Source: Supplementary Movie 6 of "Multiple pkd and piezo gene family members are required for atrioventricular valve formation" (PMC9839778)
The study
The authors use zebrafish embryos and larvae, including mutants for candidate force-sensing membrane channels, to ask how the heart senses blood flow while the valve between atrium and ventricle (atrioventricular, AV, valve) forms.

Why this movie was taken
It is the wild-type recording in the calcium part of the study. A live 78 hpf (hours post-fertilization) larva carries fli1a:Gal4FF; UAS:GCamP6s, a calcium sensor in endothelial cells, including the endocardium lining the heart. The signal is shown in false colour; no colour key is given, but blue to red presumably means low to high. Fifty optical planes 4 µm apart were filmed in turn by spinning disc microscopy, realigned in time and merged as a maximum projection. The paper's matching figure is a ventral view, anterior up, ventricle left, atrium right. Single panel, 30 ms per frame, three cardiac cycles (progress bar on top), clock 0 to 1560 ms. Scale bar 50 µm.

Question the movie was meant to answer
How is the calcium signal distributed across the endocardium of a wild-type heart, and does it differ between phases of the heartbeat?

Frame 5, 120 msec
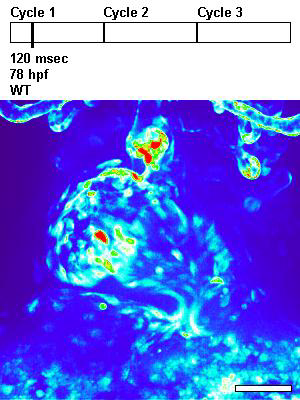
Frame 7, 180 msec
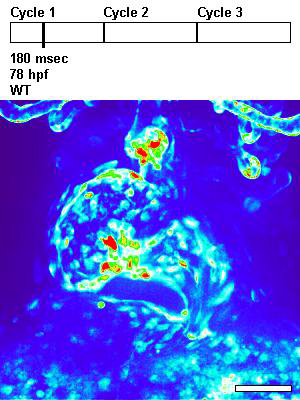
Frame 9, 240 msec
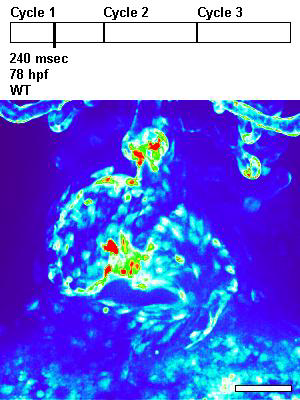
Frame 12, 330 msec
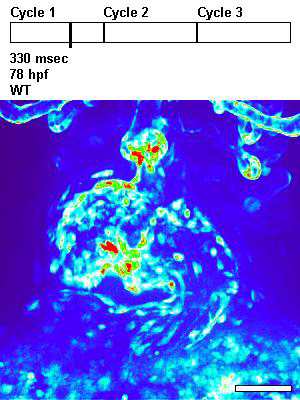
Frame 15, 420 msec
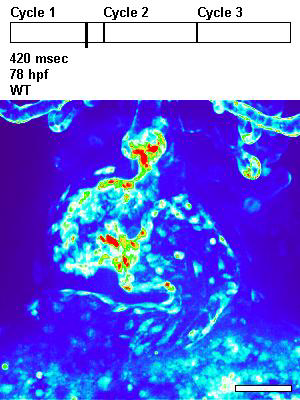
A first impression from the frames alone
Two groups on opposite sides of the AV canal differ in timing: one stays at peak GCaMP6s level, the other peaks during filling and closure. Seen: in all three beats the original cluster keeps its peak signal at every phase. The second group, roughly 25-30 µm away across the canal by eye against the scale bar, is moderate or absent in early atrial emptying, appears or enlarges over about 60-90 ms of filling (frames 5-8, 22-24, 39-42), then shrinks in early ventricular contraction (9-12, 26-29, 42-48). Known: the two AV cushions experience different flow and do not remodel in step. Inference: the groups may belong to opposing leaflets, one with sustained calcium and one with filling- or coaptation-linked calcium, which a canal-averaged measurement would hide. Alternatives: display saturation hides swings in the original cluster, the second group tilts or crosses planes, or sensor expression differs between cells.

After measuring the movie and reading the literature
Valve-cell brightness swings likely follow heart motion
In a beating larval zebrafish heart, bright spots near the valve change brightness at the same moments in every beat, but they do not form two opposing groups, and similar swings appear elsewhere in moving hearts, so they probably reflect moving tissue more than calcium.

The test that would settle this, a calcium-insensitive second colour or the unprojected planes, cannot be run on these files. What follows covers one wild-type larva and three beats.

The atrioventricular canal holds several very bright endocardial spots. The first reader saw one that stays at the top of the colour scale and a second group across the canal that brightens during filling and fades as the ventricle contracts, and proposed two leaflets with different calcium timing.

Part is in the pixels. The original cluster is at the top of the display in 51 of 51 frames, and one spot about 20 µm away brightens during filling and then fades in 3 of 3 beats. But only 1 of the 3 spots in the 'second group' does this. One stays bright; another dims only around atrial emptying and then remains near maximum. The original cluster is clipped, and its clipped area nearly doubles during each beat. Leaflets cannot be identified in a projection.

Are the swings calcium? Similar ones occur wherever tissue moves: 14 of 14 automated tracks elsewhere in this heart and 7 of 10 in the pkd triple mutant heart swing by a quarter or more, against 1 of 20 in vessels and 0 of 18 in a non-beating heart. Tracks are pooled over beats, and the non-beating heart also lacks flow. In 3 of 4 spots the fastest drop is 31-34% in 60 ms, in every beat; GCaMP6s, with a half-decay of 346 ms even at 37 °C, could lose about 11%, provided display black is near zero. The adjoining lower ventricular rim brightens with the filling-phase spot while the upper rim darkens.

Several measurements count against a simple artefact. Blur at the measured speeds predicts troughs of 0.92-0.97 where 0.56-0.71 is observed, and disc-averaged light falls as much as peak light. Peak brightness follows speed only weakly, and mean signal in the canal box rises during filling. So in-plane blur is rejected; tilt, axial movement, overlap or plane realignment remain as inferred causes. The matching spot's later fade is slow enough for the sensor, so real calcium in that one spot is not excluded.

The paper reports AV enrichment without significant difference between cardiac states, from canal-averaged projections, and plots no spots. Movement sensitivity of GCaMP in zebrafish hearts, and its ratiometric correction, is published. The two-leaflet reading is unsupported.

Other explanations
1. Real filling- or closure-linked calcium in M1 (1 spot, 3 beats, 1 larva), about 0.08. For: repeatable; slow fade is sensor-compatible. Against: its early drop is too fast (31% in 60 ms), and the adjacent rim brightens with it.

2. Two leaflets with different calcium timing, about 0.02. For: spots differ in timing. Against: only 1 of 3 spots fits, O is clipped, leaflets unidentified.

3. In-plane motion blur alone, about 0.03. For: the canal is visibly smeared in frames 4-5. Against: predicted loss far smaller than observed.

4. Errors in realigning 50 planes filmed at different times, about 0.1 as main cause. For: could create false overlaps that repeat. Against: not directly tested; small beat-to-beat SD (at most 0.04) does not exclude a repeated misalignment.

5. Steady differences in sensor expression or baseline calcium explain why O clips; compatible with the best explanation and untestable in one colour.

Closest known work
Nearest: PMC9839778 (source, opened). Same movie, steady canal-averaged enrichment. What is left beyond it: per-spot traces showing phase-locked brightness, which I do not read as calcium.

PMC8771564 (opened, passages): says GCaMP in the zebrafish heart is highly sensitive to movement; ratiometric Twitch-4 largely corrects it. Same artefact class, but myocardium.

PMC5138832 (opened, passages): GCaMP6s decay half-times used here.

PMC13025464 (review, opened, passages): beat-driven, ATP-dependent calcium oscillations in AV endocardium; inferior cushion lags the superior and has lower shear at 48 hpf. The primary calcium papers it cites were not found or opened.

PMC8794269 (opened, passages): suggests comparing force and Nfat activity in superior versus inferior regions; no within-beat calcium comparison found in the passages.

PMC6779468 (opened, passages): outflow valve mechanosensors; no within-beat leaflet calcium found in the passages.

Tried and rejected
- One 'second group' with one timing: 1 of 3 spots fits.
- Constant original cluster: clipped area nearly doubles in 3 of 3 beats.
- In-plane blur as the cause: predicted loss too small. This overturns my first-draft reading of the a check smear test.
- Speed as sole predictor: weak.
- Global drift or bleaching: vessels flat.
- Copied beats: no.
- Leaflet assignment: not possible from the projection.

